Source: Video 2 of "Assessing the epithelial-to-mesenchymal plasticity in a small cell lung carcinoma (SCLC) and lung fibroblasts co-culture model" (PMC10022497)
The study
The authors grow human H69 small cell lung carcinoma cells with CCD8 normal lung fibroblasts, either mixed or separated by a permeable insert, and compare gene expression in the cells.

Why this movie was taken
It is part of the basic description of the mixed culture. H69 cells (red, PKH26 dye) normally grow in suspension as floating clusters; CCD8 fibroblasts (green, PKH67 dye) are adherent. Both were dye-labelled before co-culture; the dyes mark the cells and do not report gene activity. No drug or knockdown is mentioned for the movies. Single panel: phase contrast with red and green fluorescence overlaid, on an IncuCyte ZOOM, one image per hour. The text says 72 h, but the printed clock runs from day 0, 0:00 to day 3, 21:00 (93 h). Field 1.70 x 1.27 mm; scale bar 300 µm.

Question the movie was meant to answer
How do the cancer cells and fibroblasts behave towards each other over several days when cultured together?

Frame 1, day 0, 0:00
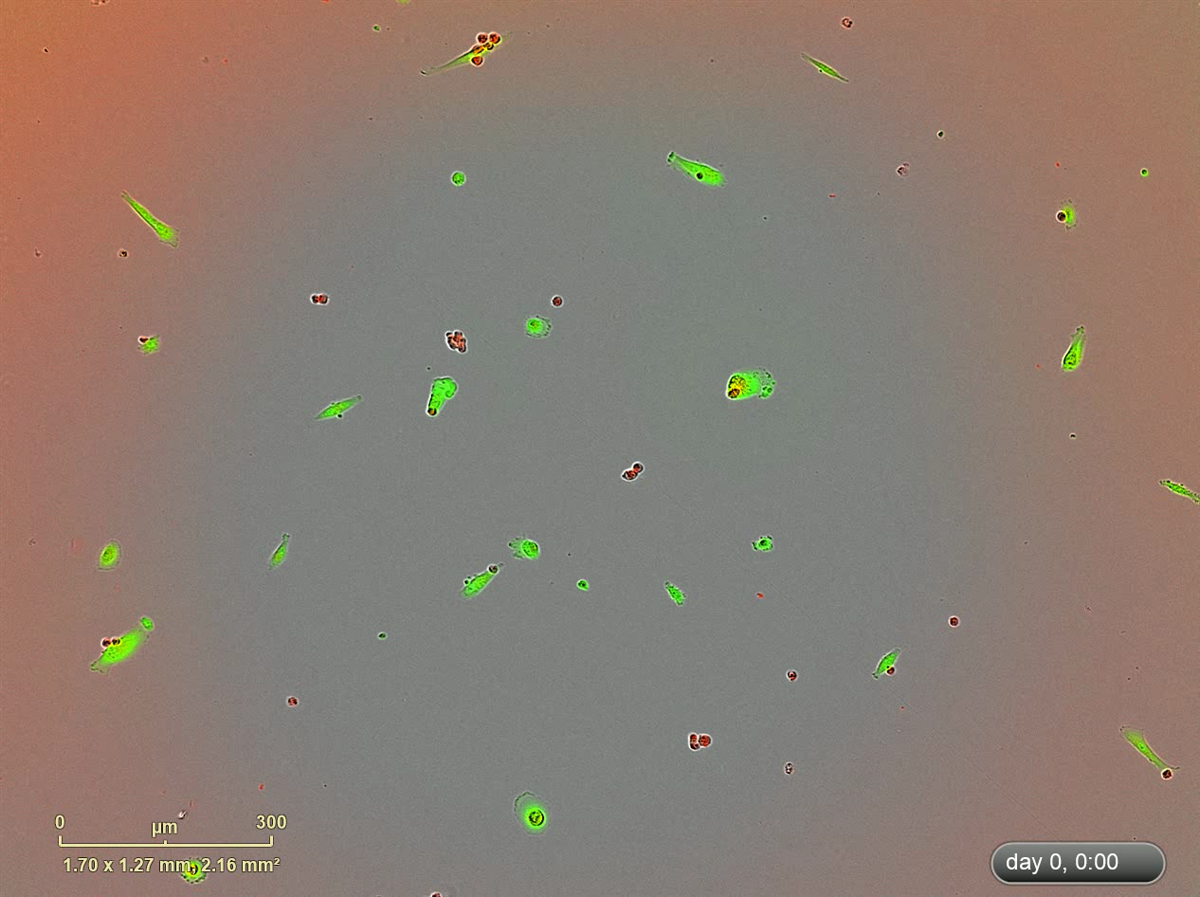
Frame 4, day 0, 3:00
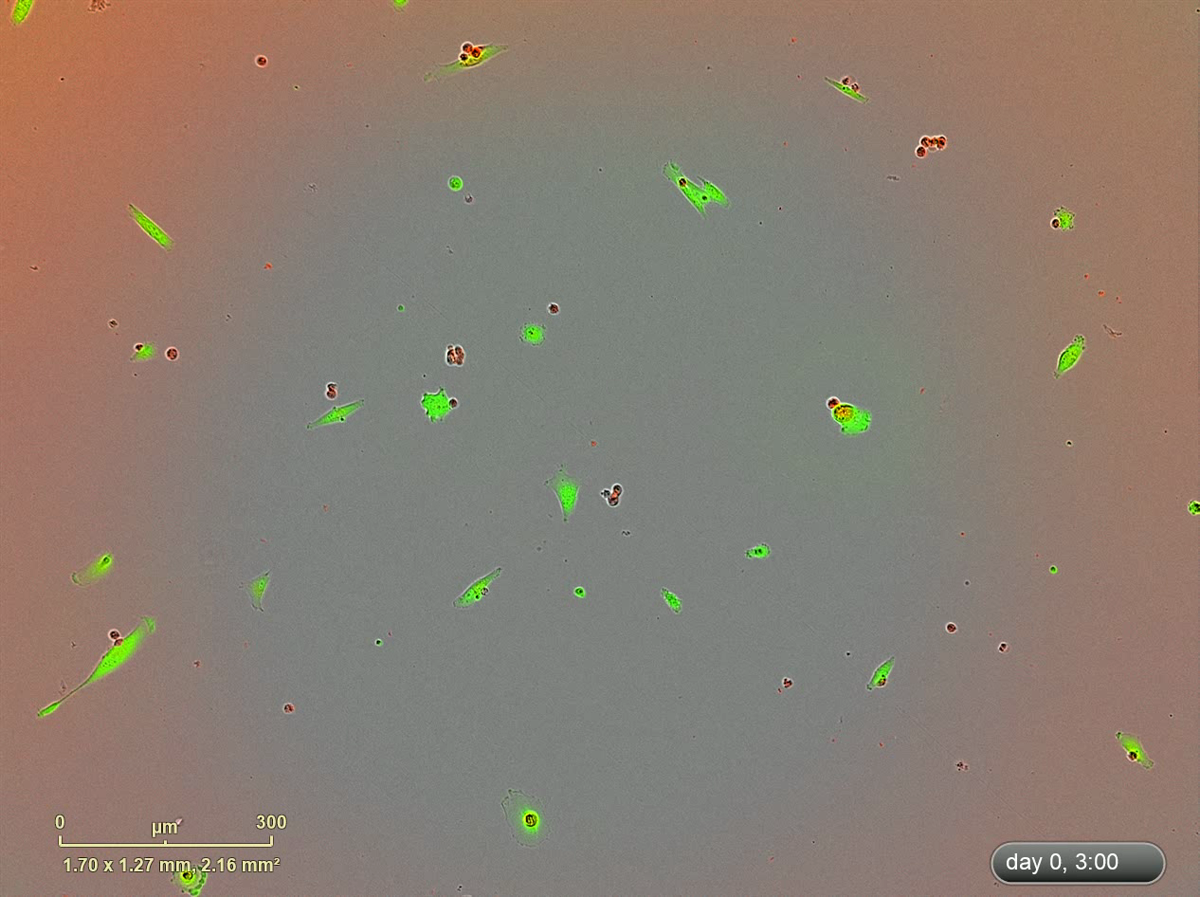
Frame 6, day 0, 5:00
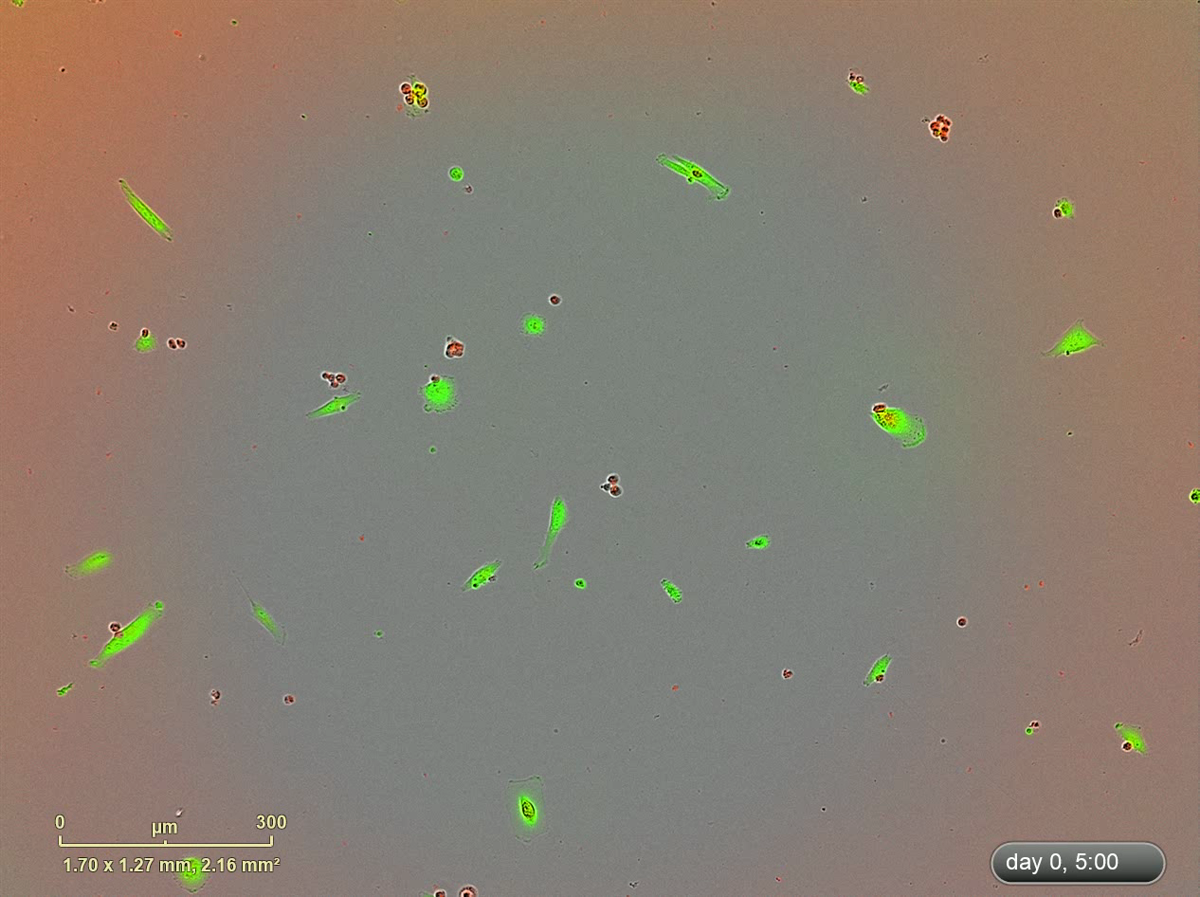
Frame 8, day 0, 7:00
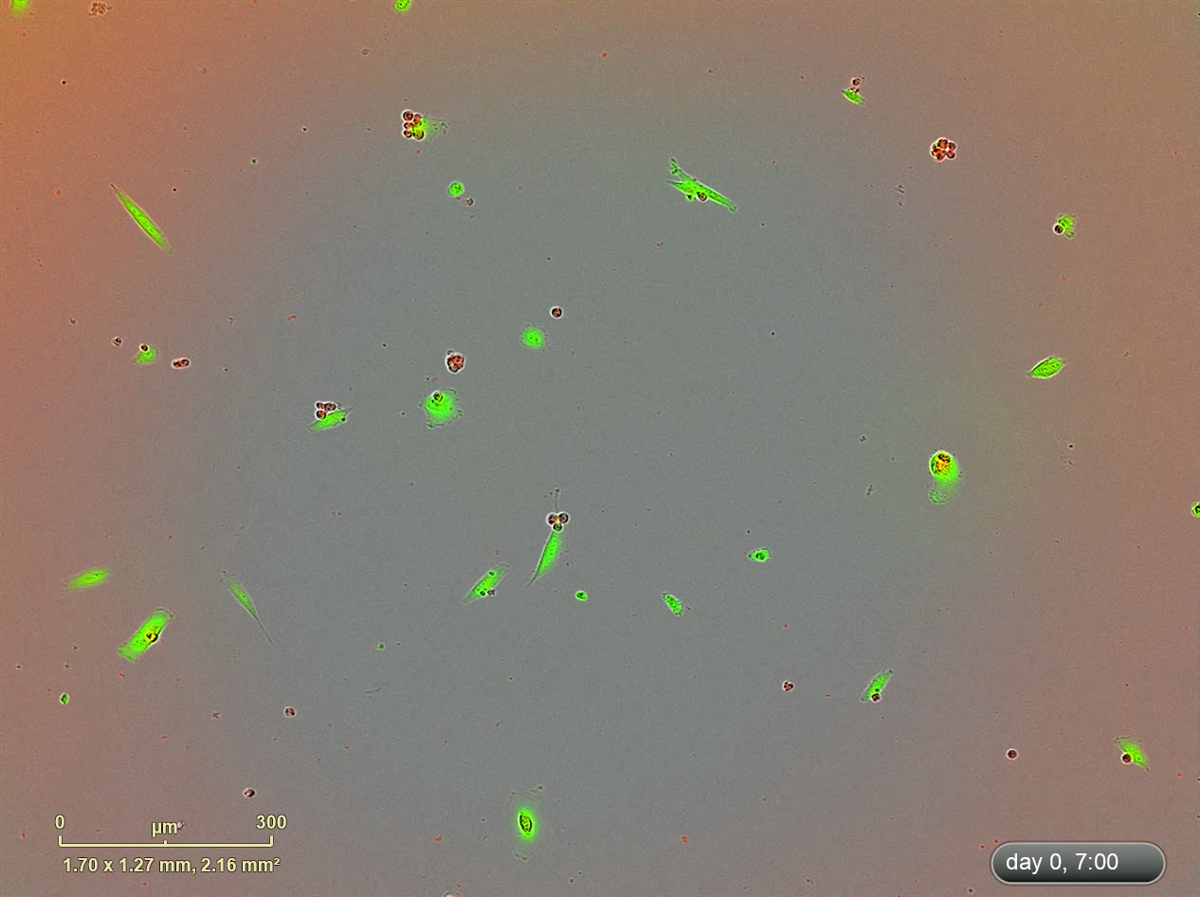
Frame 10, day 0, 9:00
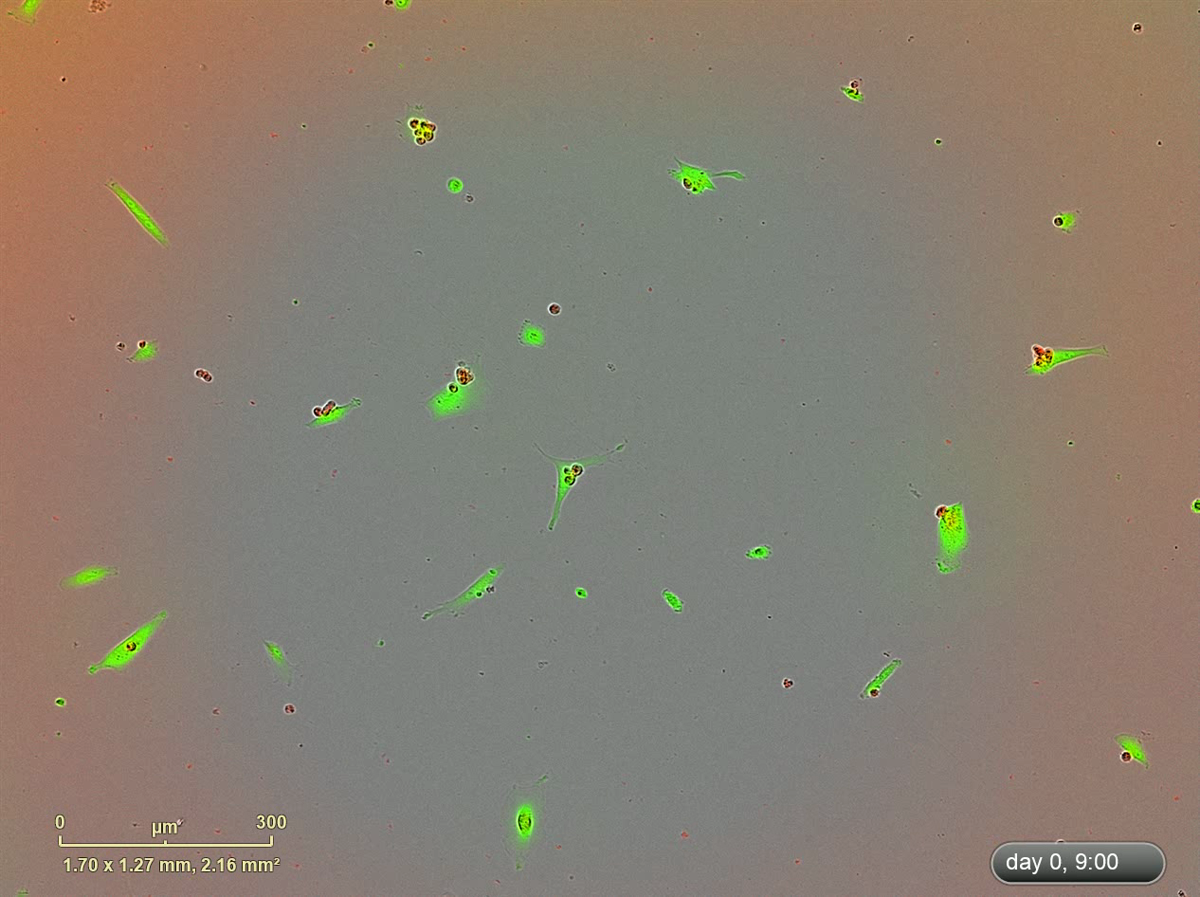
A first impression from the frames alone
Small fibroblasts stay compact for two days or more, then spread or polarise late. Seen: several small, strongly PKH67-labelled bodies hardly move or spread on days 0 and 1, while other fibroblasts polarise within hours. The small host above centre grows a pointed process at about day 2, 5:00-7:00 and becomes elongated. A ragged body below centre seems drawn out by about day 2, 13:00-18:00. The oval body to its right becomes a smooth spindle by day 2, 21:00, and at 23:00 the incoming central fibroblast's lamella meets it; small motile cells then occupy the spot. A nearby smaller round body never changes. Inference: these are viable, slow-spreading cells released by recovery from dye or trypsin stress, medium or matrix conditioning, or neighbour contact. The notes treat such cells as background or passive hosts. At least two began elongating before another fibroblast arrived, so contact is not required for all.

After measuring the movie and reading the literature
Two compact fibroblasts wait two days, then elongate
In one sparse culture, two of ten initially compact fluorescent fibroblast bodies took on an elongated form only after about two days, a third lengthened slowly over the first two days and two round ones never did; the cause was not tested and the delay was not seen in a second movie.

The cause cannot be tested here: neither movie has fibroblasts alone, unstained cells or a viability marker. What can be tested is whether some small fibroblasts really wait for two days.

Ten green bodies were compact at the start. Two of the ten (A and H) took on an elongated form only after about two days. One (B) lengthened slowly; two round ones (C and D) never did; three (F, G, T) were elongating within 2 to 10 hours. The remaining two were one already elongated and one lost by tracking.

The two late cells differ. H enlarged from the first day while staying roughly round, then became bipolar between frames 54 and 56. It was late to polarise, not arrested. A stayed within 6 um of its place for 48 hours. Between frames 48 and 49 it lengthened by 7-10 um under four thresholds, more than any earlier hourly rise (3-5 um), while a nearby round body did not change. Yet its length had drifted up and down before, and its larger elongation came at frames 64-70, when a fibre from an incoming fibroblast was close by. So A's first step, one cell, came without visible contact; its second cannot be separated from the neighbour's approach.

The events after frame 70 also need correcting. Of three small motile cells, one is incoming. The others are best traced to B and A, though A is overlapped for five frames and its 190 um shift was placed by hand. Both end as spindles, so these two were probably alive; whether contact mobilised them is unknown.

The likeliest account is an ordinary spread of recovery times after plating and labelling. That is inference. Initial size does not predict the delay. Conditioning remains possible: A, B and H change within about 12 hours of each other by shape (frames 44-56), but H and B were already enlarging and C and D never responded. In the second movie none of four compact cells was late, but with these numbers chance alone would give that about four times in ten. It neither repeats nor contradicts the finding.

The paper's text passages and Figures 1, 2 and 7 do not report fibroblast spreading. The nearest paper opened, PMC6310885, already notes heterogeneous spreading on shorter timescales. What remains is a long delay in two cells of one field: real, small and unexplained.

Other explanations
1. Conditioning of medium or matrix (20%). For: A's step and H's polarisation are 5-7 h apart, B's AR change point (44) is near too; Movie 1 is denser (12 objects in 0.51 mm2 against 23 in 2.16 mm2) and its four cells were early. Against: H and B were lengthening from day 0-1, C and D never responded; the between-movie difference is compatible with chance (0.42).

2. Contact or approach of another fibroblast (10% for onset). For: A's main lengthening at 64-70 coincides with an incoming fibre; B deforms within an hour of contact (70-71). Against: A's first step and B's early lengthening come before any visible contact. Whether contact helped A and B move later is open (2 of 2 moved; no uncontacted comparison).

3. H69 attachment: A and B carried none before they changed; H carried them for over 24 h before polarising, so it is neither proved nor excluded for H.

4. All later motile cells are incoming and the bodies are fragments (5%). Against: A, B and H extend processes. Partly true: 1 of the 3 is incoming, and A's identity through frames 75-79 is inferred. C and D are probably dead or non-adherent (not tested).

5. Focus, jitter or threshold artefact (under 3%): A's step holds under four thresholds and C is flat.

6. A slow or senescent-like subset: not separable from recovery here.

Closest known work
PMC6310885 (passages opened; Dynamic microtubules drive fibroblast spreading, 2018). Same: fibroblasts spread in isotropic or anisotropic modes and it cites early work showing large heterogeneity in spreading kinetics. Differs: minutes to hours, no co-culture. What is left as new: only the length of the delay, two days or more, in 2 of 10 compact bodies of one field.
PMC7463699 (not opened; title and abstract): polarity in spreading Rat2-type fibroblast assays at shorter times; cell type and timescale not checked in the paper.
PMC10390660 and PMC12087298 (not opened): PKH dye damage to vesicles or dye particles, not delayed spreading.
Eight title-and-abstract searches returned no paper on fibroblasts that polarise after about two days; absence from these searches is weak evidence.

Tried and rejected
Initial size as the cause: not supported. Refocus or threshold artefact at frames 48-49: rejected. Movie 1 difference as evidence for a density effect: too few cells (0.42). My first version compared A (20% step) with others at 40% gain; redone with one set of criteria. It also said nothing approached A before 70; a fibre is near from about 61-66. Dye loss as a viability sign: A, B and H lose about half, C little, but D also loses half and bleaching is confounded. Movie 1 lengths in a check used the wrong scale; remeasured. Tracks of E2, E, J and K were interrupted or swapped; E's hour is no longer used.

